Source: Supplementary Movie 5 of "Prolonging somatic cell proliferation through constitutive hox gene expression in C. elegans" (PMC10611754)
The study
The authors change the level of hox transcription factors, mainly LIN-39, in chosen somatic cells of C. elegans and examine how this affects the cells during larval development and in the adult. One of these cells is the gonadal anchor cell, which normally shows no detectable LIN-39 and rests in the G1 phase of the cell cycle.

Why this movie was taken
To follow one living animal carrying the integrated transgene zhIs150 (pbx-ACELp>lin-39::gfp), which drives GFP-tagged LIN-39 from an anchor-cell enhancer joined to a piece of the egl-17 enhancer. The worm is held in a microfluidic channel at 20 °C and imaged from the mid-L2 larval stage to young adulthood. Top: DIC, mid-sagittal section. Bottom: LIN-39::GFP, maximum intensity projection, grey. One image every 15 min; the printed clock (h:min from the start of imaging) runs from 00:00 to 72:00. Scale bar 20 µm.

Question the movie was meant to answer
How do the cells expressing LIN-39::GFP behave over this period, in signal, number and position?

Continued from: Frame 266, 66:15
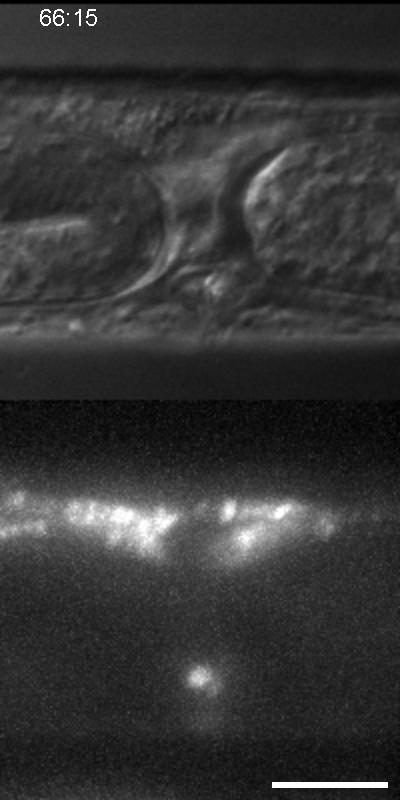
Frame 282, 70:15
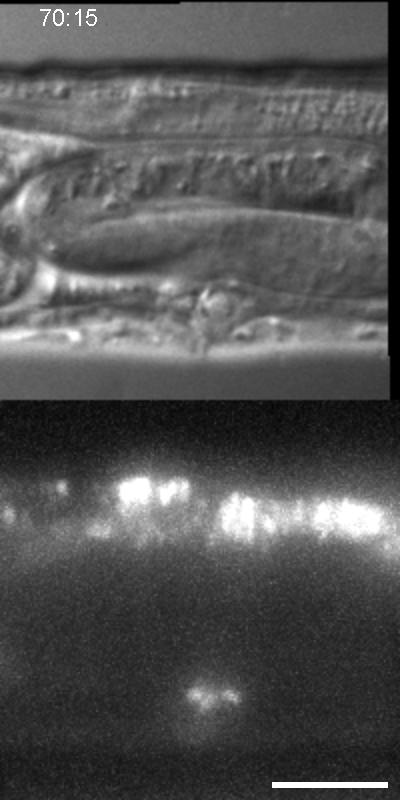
The uterus now holds at least one live embryo that has grown worm-shaped, so embryos are being retained. A body next to the vulva shows a long inner fold at 67:00, curved, overlapping parts at 67:30 and 69:00, and by 70:15 a smooth, tapering tube over 40 µm long inside a rounded outline. This is probably a two- to threefold embryo.

Normally embryos spend two to three hours in utero and are laid near the 30-cell stage (PMC10987095), hours before this shape. Eggs have lain beside the vulva far longer here, so laying is probably failing. The closed slit is not itself the defect, since the normal adult vulva stays shut except when muscles open it (PMC7544507). An AC, or AC daughters, left at the vulval apex could block the passage, though confinement in the channel might also suppress laying.

LIN-39::GFP repeatedly resolves into three dim foci, two upper ones up to about 7 µm apart and a lower one, at 66:45, 67:45, 68:15, 69:30 and 70:15. It gathers at 69:00 beneath the gap between embryos, then opens again. Total signal shows no clear fall, so the peaks look dimmer mainly because the protein is spread out. At least two labelled nuclei, probably AC-derived, fit this better than one deforming nucleus; the third may be vulval.

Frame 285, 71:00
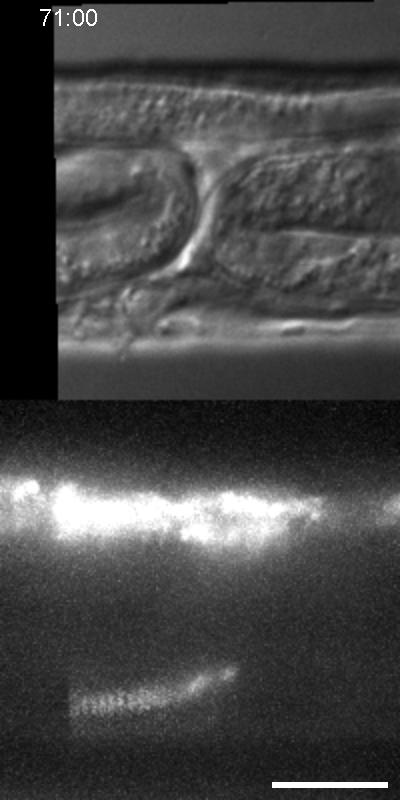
The uterus now holds at least two elongated embryos end to end over the closed vulva, strengthening the case for retention. Between 70:15 and 71:00 their rounded ends slide back and forth along the body, with the nearer embryo's end reaching roughly 17 µm past the vulva, then about 34, then about 12. Its inner folds also change shape. In other work, embryos twitch and roll once their muscles work at about the twofold stage, so they probably move themselves as well as being pushed by the mother. None is laid.

At 70:30 and 70:45 LIN-39::GFP shows a bright focus, a dimmer one about 2 µm below it and a third 6–8 µm to the side, with the faint stalk. At 71:00 it becomes a comb-like streak nearly 30 µm long, which is almost certainly the worm sliding during the z-stack, recording the same sources repeatedly, not migration, division or spread into the uterine seam. That frame therefore cannot count nuclei, but the three-part pattern before it is sharp enough to keep more than one labelled nucleus the better reading.

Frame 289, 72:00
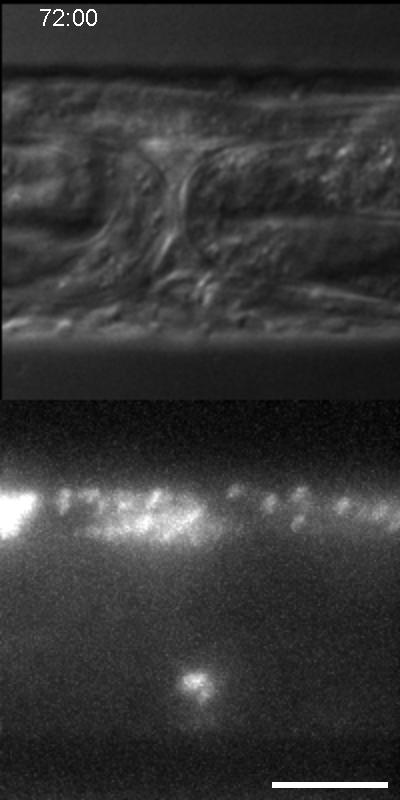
The two retained embryos slide across the vulva, and the LIN-39::GFP foci beneath them shift with the gap between them. That gap lies roughly 20 µm to one side at 71:15, 17 µm to the other at 71:30, 5 µm back by 71:45, then almost above the slit at 72:00. At 71:15 and 71:45 three foci are resolved: a close pair 2–2.5 µm apart over the vulva and an upper one 5–8 µm away on the side of the gap. At 71:30 the brightest focus lies on the other side, again toward the gap, with a second 4–5 µm from it. At 72:00 two overlap, about 2.5 µm apart.

Moving embryos thus probably drag the uterine-side nucleus or nuclei, while the lower focus stays at the head of the vulval stalk. Two AC-derived nuclei plus a weakly expressing vulval cell, or three AC descendants, would give this pattern; parts of one distorted AC are less likely but not excluded.

No egg leaves, and LIN-39::GFP remains over the vulva without spreading along the uterine seam. The movie ends with more than one labelled nucleus probable, although no mitosis was caught, and the cause of retention remains unproven.

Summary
The anchor cell (AC) induces the vulva with LIN-3/EGF, and normally fuses into the uterine seam so that eggs can pass. Here it carries ectopic LIN-39. The AC is out of view at 00:00; its nucleus is already labelled at 00:30 and clips the display by 02:45. The vulval precursors still respond: an invagination appears by 12:00, slowly enlarges, and becomes a tall folded dome by 41:45. The growing tissue probably carries the AC from about 10 to 22 µm above the ventral surface. The dome collapses into a slit by 44:30, some 30 hours after the invagination formed and far slower than normal, and the AC sinks to 16–17 µm, still beside the slit's top. From about 54:30 the uterus fills, the AC signal fades and the cell drops to 10 µm. From 61:45 the signal separates into two foci, and from 65:30 often three. Folding embryos are recognisable by about 65:30 and elongated ones by 70:15. None is seen leaving by 72:00.

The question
Signal: LIN-39::GFP is strong and mainly nuclear from 02:45, apart from a dip near 07:00, until about 55:00. It fades to about 61:00, then the total holds roughly level while it is spread over several foci; clipping hides earlier changes. A much weaker signal lies along the vulva from about 45:00. Number: one nucleus-like signal persists through vulval development, with no lasting daughter. From 61:45 two foci recur, and from 65:30 three, which draw together (64:15, 69:00, 72:00) and reopen. Late AC division in the young adult, giving at least two nuclei, is the likeliest reading; a third focus may be vulval. No mitosis was caught, and deformation or fragmentation of one nucleus is not excluded. Position: the labelled cell or cells stay at the vulval apex instead of departing along the uterus. That suggests failed or delayed seam fusion, which needs membranes to confirm. One animal without a control cannot assign these outcomes to LIN-39.

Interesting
1. The AC seems to wait until young adulthood to divide, whereas in another larva with this transgene it splits into two equal nuclei before the vulva invaginates. The response to LIN-39 may vary in timing, or a threshold may be crossed at different ages. Moderately sure of more than one nucleus, less of division. Test: AC histone and membrane markers with a G1/S reporter, imaged every few minutes from 58:00.

2. Embryos appear to be retained: at least two elongated embryos lie end to end over a closed vulva by 71:00. An unfused AC or its daughters may block the passage, or confinement may suppress laying. Fairly sure of retention, unsure of cause. Test: non-transgenic siblings in the same channels, and AC ablation after vulval induction.

3. The upper foci swing toward the gap between embryos (71:15–72:00) while a lower one stays over the vulva. Embryos may drag AC-derived nuclei on the uterine side. The lower focus may be a vulC or vulD cell reading the enhancer's egl-17 piece, since egl-17 is normally active there into adulthood (PMC1857733). Low confidence. Test: a vulval-cell marker, and imaging with muscle paralysis or without embryos.

